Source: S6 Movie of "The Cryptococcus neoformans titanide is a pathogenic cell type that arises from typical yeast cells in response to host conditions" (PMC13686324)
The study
The authors characterise titanides, small oval cells (2–4 µm) of the fungal pathogen C. neoformans found in cultures grown under host-like conditions, and compare them with ordinary yeast grown in rich medium (YPD), including how they interact with host cells.

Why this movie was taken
It is the no-opsonin condition of a macrophage co-culture assay. Mouse macrophage-like J774 cells, stimulated with IFN-γ (the methods also mention LPS), were mixed with H99 strain fungi that had not been coated with the anti-capsule antibody 18B7, at about 3 fungi per macrophage, in DMEM at 37 °C with CO2. Part A uses YPD-grown yeast; part B uses titanides filtered from 72-hour cultures. The images are greyscale transmitted light with no fluorescent marker. The file appears to show A and then B one after the other, with a change of field and frame border; this order is inferred, not stated. Images were taken every 20 min for 5 h according to the methods and caption; the printed clock appears to be hours:minutes and probably restarts for part B. Scale bar 10 µm.

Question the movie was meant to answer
How do macrophages and fungal cells of each type interact over time when no opsonin is added?

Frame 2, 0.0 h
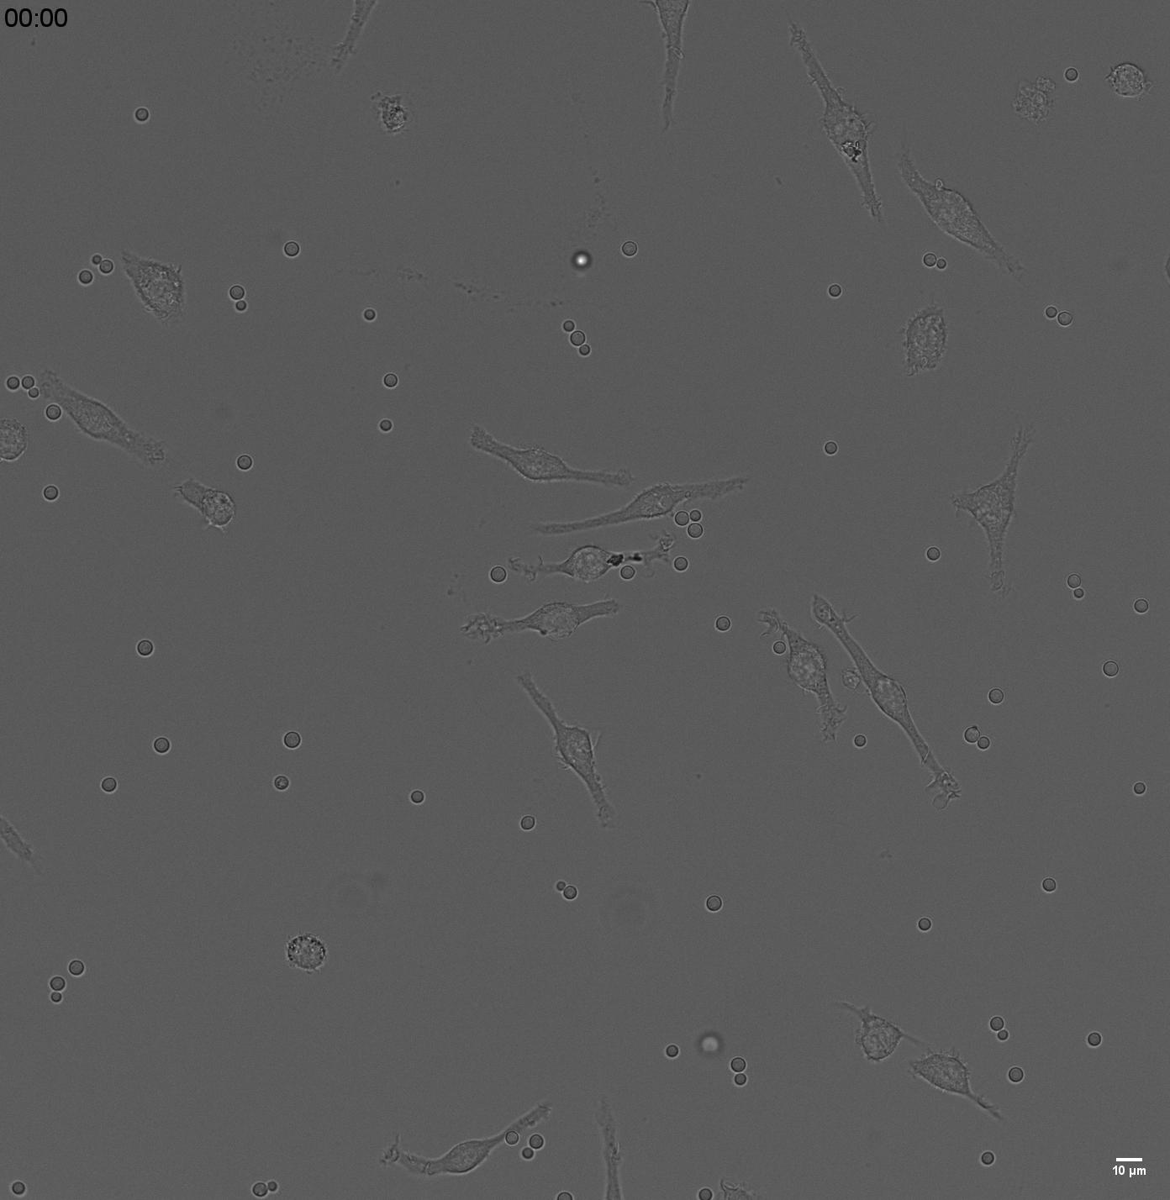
Two cell populations share this dish: adherent J774 macrophages and free *Cryptococcus* yeast. The macrophages lie flat, most pulled into spindles with ruffled, spiky ends, the shape of cells gripping the substrate and probing by actin-driven protrusion; a few are round and granular, so loosely attached, dividing or unhealthy. The opening card names a YPD-yeast inoculation without opsonin, and the fungi fit: smooth spheres about 5 µm across, not 2–4 µm oval titanides. Many carry a smaller partner, probably a bud, so the population seems to have been growing when it was added.

A macrophage normally engulfs a particle when its surface receptors bind it and actin drives a membrane cup around it. Anti-capsule antibody would offer Fc receptors that grip. Without it, the polysaccharide capsule, invisible here without a counterstain, is thought to hide the cell-wall sugars that macrophages recognise; in other work only about 6–9% of human macrophages held an uncoated cryptococcus after 2 h (PMC5937213). The experiment asks whether contact alone leads to engulfment, and whether yeast outgrow the macrophages.

At the start, nearly all yeast lie free between macrophages. A few touch or sit beside them, as in the central group, but one still image cannot separate attachment from chance proximity. Some macrophages already contain vacuoles or dark inclusions, which I would not call ingested yeast.

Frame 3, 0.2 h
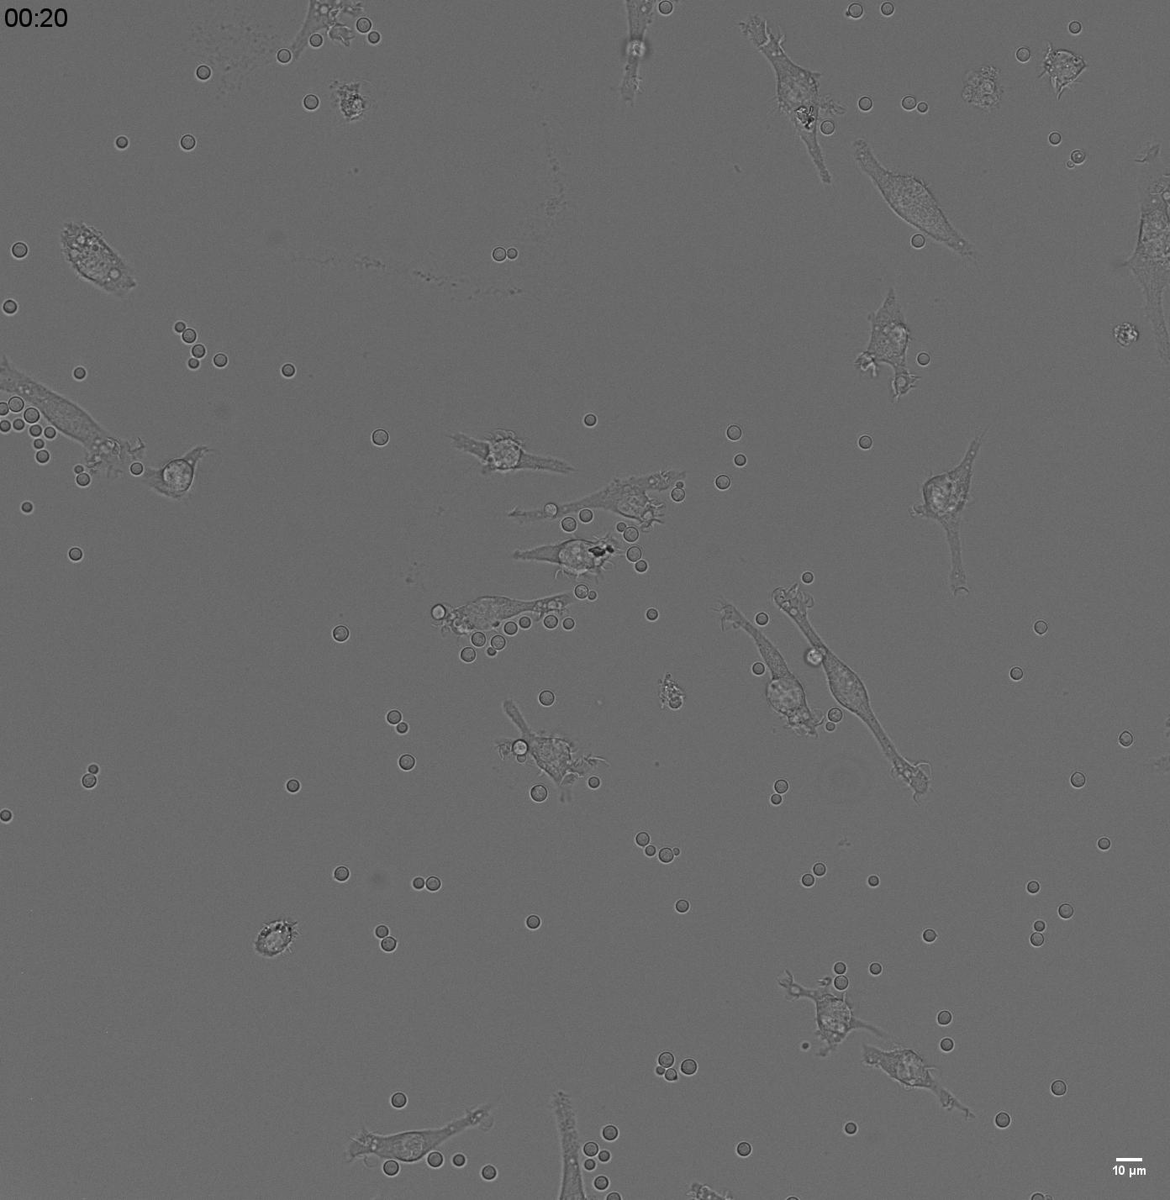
The yeast have come into contact with the macrophages, but clear engulfment is not visible. By 20 min on the clock, more yeast are in focus and nearly all have new positions. Yeast cannot crawl, and 20 min is too short for budding to explain the increase, so they are probably still settling and drifting. Several macrophages now have yeast lined up along one flank, most clearly the lowest spindle of the central group. That one-sidedness suggests that drifting yeast are being stopped by the cell bodies rather than drawn to them, though weak adhesion could help hold them.

The macrophages are remodelling their actin: central cells that were smooth spindles now have thicker bodies, fine curved protrusions and more vacuoles. Contact may provoke this, but cells with few neighbours change too, so IFN-γ activation or handling could contribute. A few bright spheres overlie macrophages, probably yeast resting on top; transmitted light cannot rule out early uptake.

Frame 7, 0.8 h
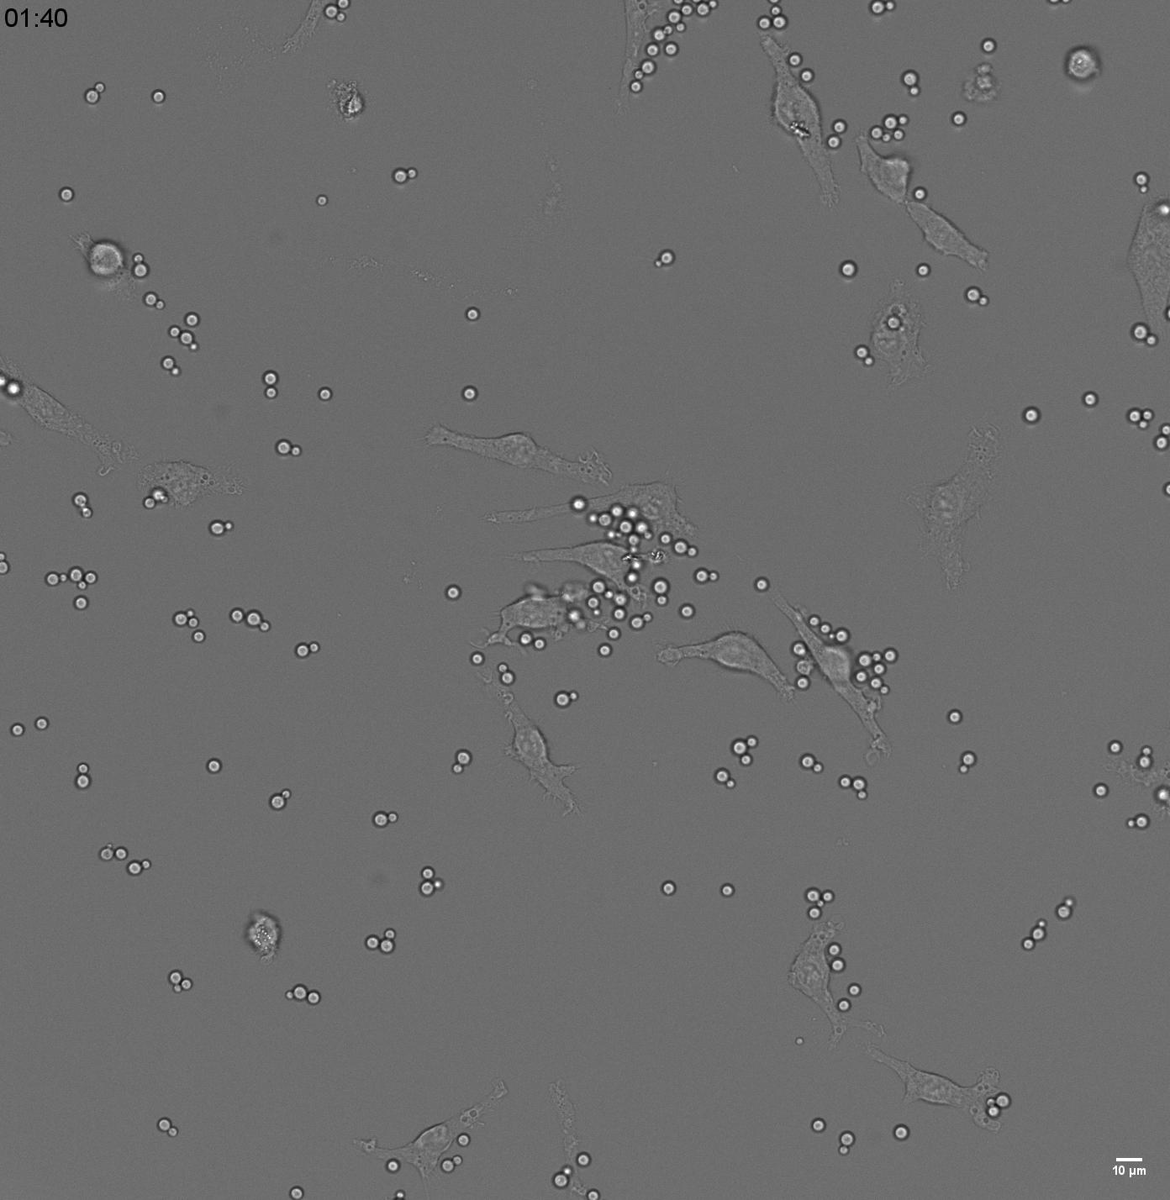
Most contact between macrophages and uncoated yeast is loose and reversible, as expected if few receptors grip the capsule. The far-left macrophage and the lone one below the central group each had a crowd of yeast at their margins, then lost nearly all of it. Yet the far-left cell keeps two yeast, raised above the focal plane at its upper end since about 01:00, so a few seem to bind firmly without being enclosed. The ruffled central macrophages hold a growing cluster, probably fed by drift and trapping.

Budding is now visible: beside the lower-right macrophages, a yeast held on the dish shows a tiny new bud at 01:20 and a larger one at 01:40. Yeast in focus have nearly doubled since 00:00, from about 80 to 150, so settling and sharper focus probably contribute more than division.

A spindle at upper right is dividing. It was thick at 00:40 and two bodies joined by a narrow neck at 01:00, and the daughters are still joined end to end; any rounded stage fell between frames.

The spread macrophage below that pair may be starting an uptake: a yeast touched its flank at 01:00, one lay raised over its end at 01:20, and one now lies over its body. It is still as refractile as free yeast, so it may only be resting on top.

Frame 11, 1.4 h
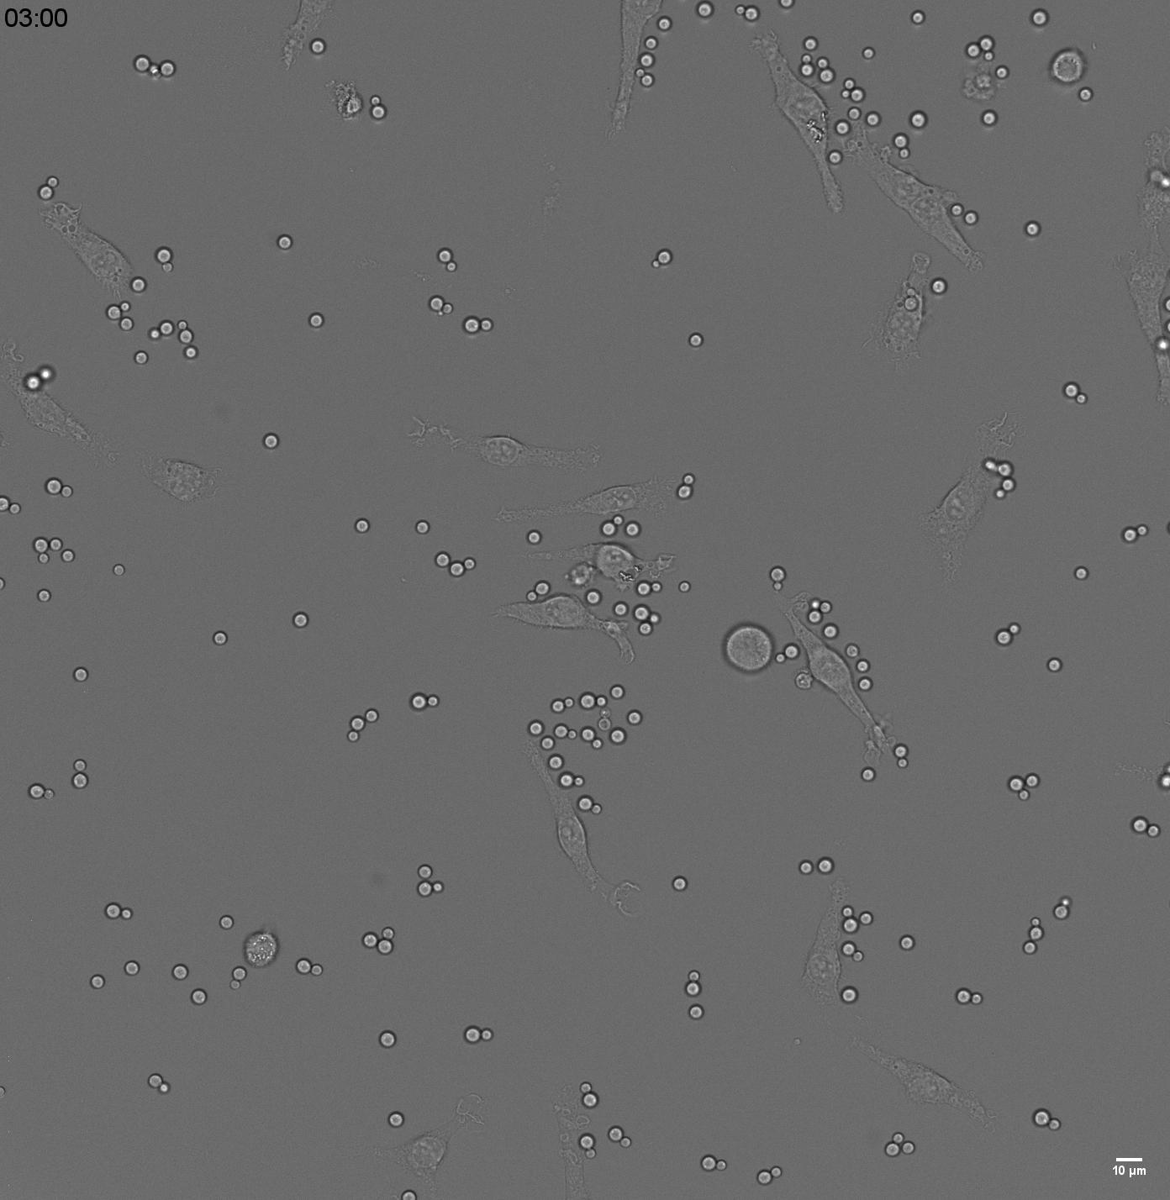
One yeast now appears to be inside a macrophage. The yeast over the spread macrophage below the upper-right pair lost about half its rim contrast by 02:00, while free yeast did not, and it has stayed paler than nearly all of them as the cell reshaped. A yeast surrounded by cytoplasm refracts less than one in medium, so engulfment was probably completed between 01:40 and 02:00. A small partner has stayed attached since 02:00, so a budding yeast was probably taken in whole. A yeast held tightly on top remains possible without depth information.

Elsewhere contact is mostly reversible. The large central cluster has broken up, so those yeast were trapped more than bound, and the number in focus stopped rising after 02:00. The far-left macrophage still carries raised yeast.

The upper-right division has apparently failed. The daughters lay side by side at 02:20 and pressed together at 02:40; at 03:00 they share one outline containing two nuclei, as if the furrow had regressed to leave a binucleate cell. Tightly apposed daughters remain possible.

A central spindle macrophage became oval by 02:40, then a large, smooth sphere. Mitotic rounding is likely, but detachment or injury would look similar until daughters appear. A round macrophage at far left spread into a spindle, so it was viable.

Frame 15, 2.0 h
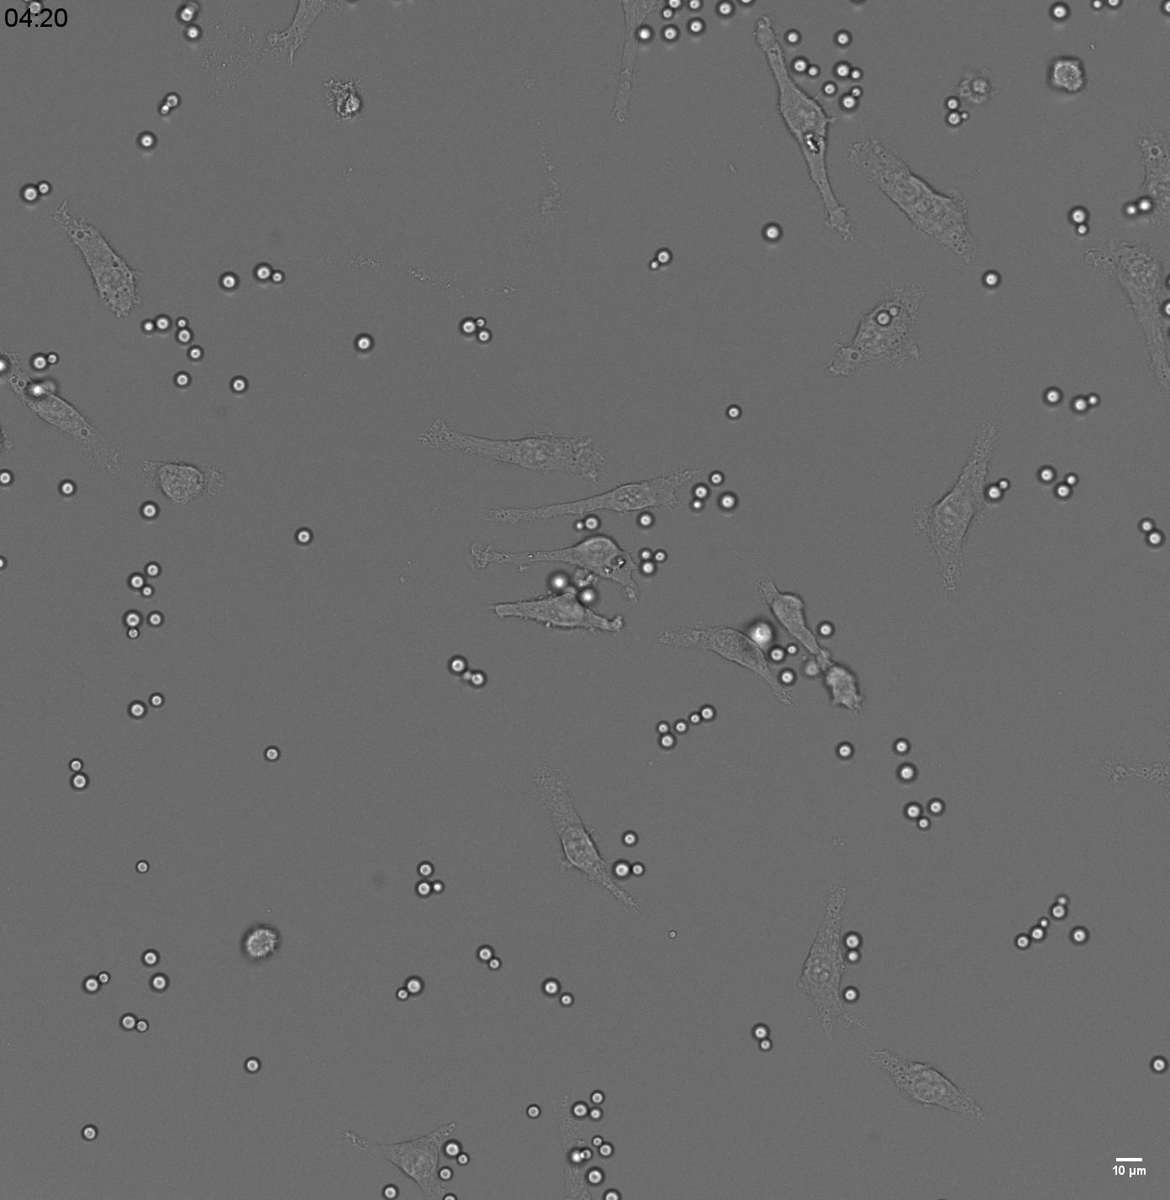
The macrophages are dividing while most uncoated yeast still come and go. The large smooth sphere was probably in mitosis: by 03:20 two bodies, one flat and ruffled and one raised, had taken its place, and the flat one then lengthened into a spindle. The neighbouring spindle rounded up by 03:40, and by 04:20 two lobes joined by a narrow neck lay there, probably daughters late in cytokinesis that are already regaining adhesion. The fate of the first cell's raised daughter is unclear in this crowd.

The earlier division at upper right has not resolved into two cells. One flat body with a single outline keeps two nuclei side by side in every frame, and it crawls and reshapes as a unit, which strengthens the reading of failed cytokinesis and a binucleate macrophage.

The probable uptake also holds. The yeast and its small partner in the spread macrophage moved with the cell body through further reshaping and stayed paler than most free yeast, while yeast crowding that cell at 04:00 were gone by 04:20. A yeast lying over a central spindle at 03:40 was gone 20 min later, so overlap alone is not engulfment. The far-left macrophage shows the third outcome: raised yeast, still brightly refractile, shifted over its body at 04:00, so they look attached but not enclosed.

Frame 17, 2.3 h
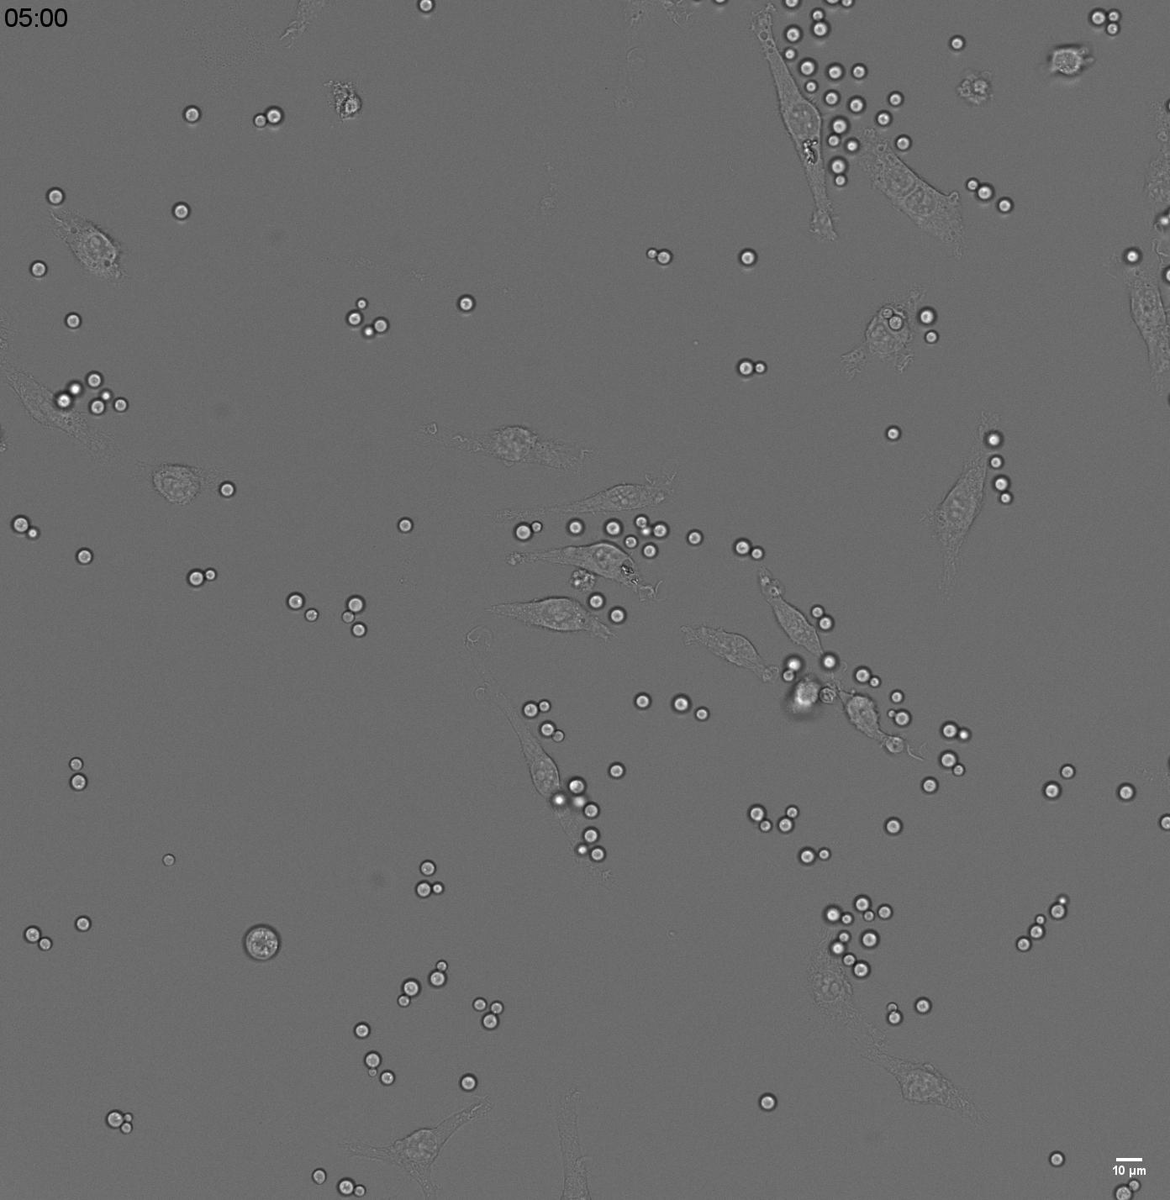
The dividing macrophage has almost finished cytokinesis. The two lobes pulled apart until only a thin bridge joined them at 04:40, and by 05:00 both had lengthened into adherent spindles with fine protrusions, as actin-driven spreading resumed. The raised body beside them, perhaps the first cell's second daughter, was knobbly at 04:40 and has still not flattened. The upper-right cell keeps two nuclei in one outline. The round macrophage at lower left has become smooth-edged and sharply circular without getting wider, so swelling is not evident; mitotic rounding or poor adhesion would fit.

By 05:00, the planned 5 h endpoint, most uncoated yeast remain outside. New crowds line the upper-right and lower-right macrophages, but earlier ones dispersed, so this looks like drift and trapping. A few yeast, including a chain at lower right, stayed in place while others moved, so they probably stick to the dish, and raised yeast remain on the far-left macrophage. The number in focus is no higher than at 00:40, so the fungi have not visibly outgrown this field.

The probable uptake persists. Its small partner, about 2.4 µm across since 02:00, now measures about 3.2 µm, and the gap between their centres has widened slightly. The yeast is probably still budding inside the macrophage, so enclosure has not stopped it growing.

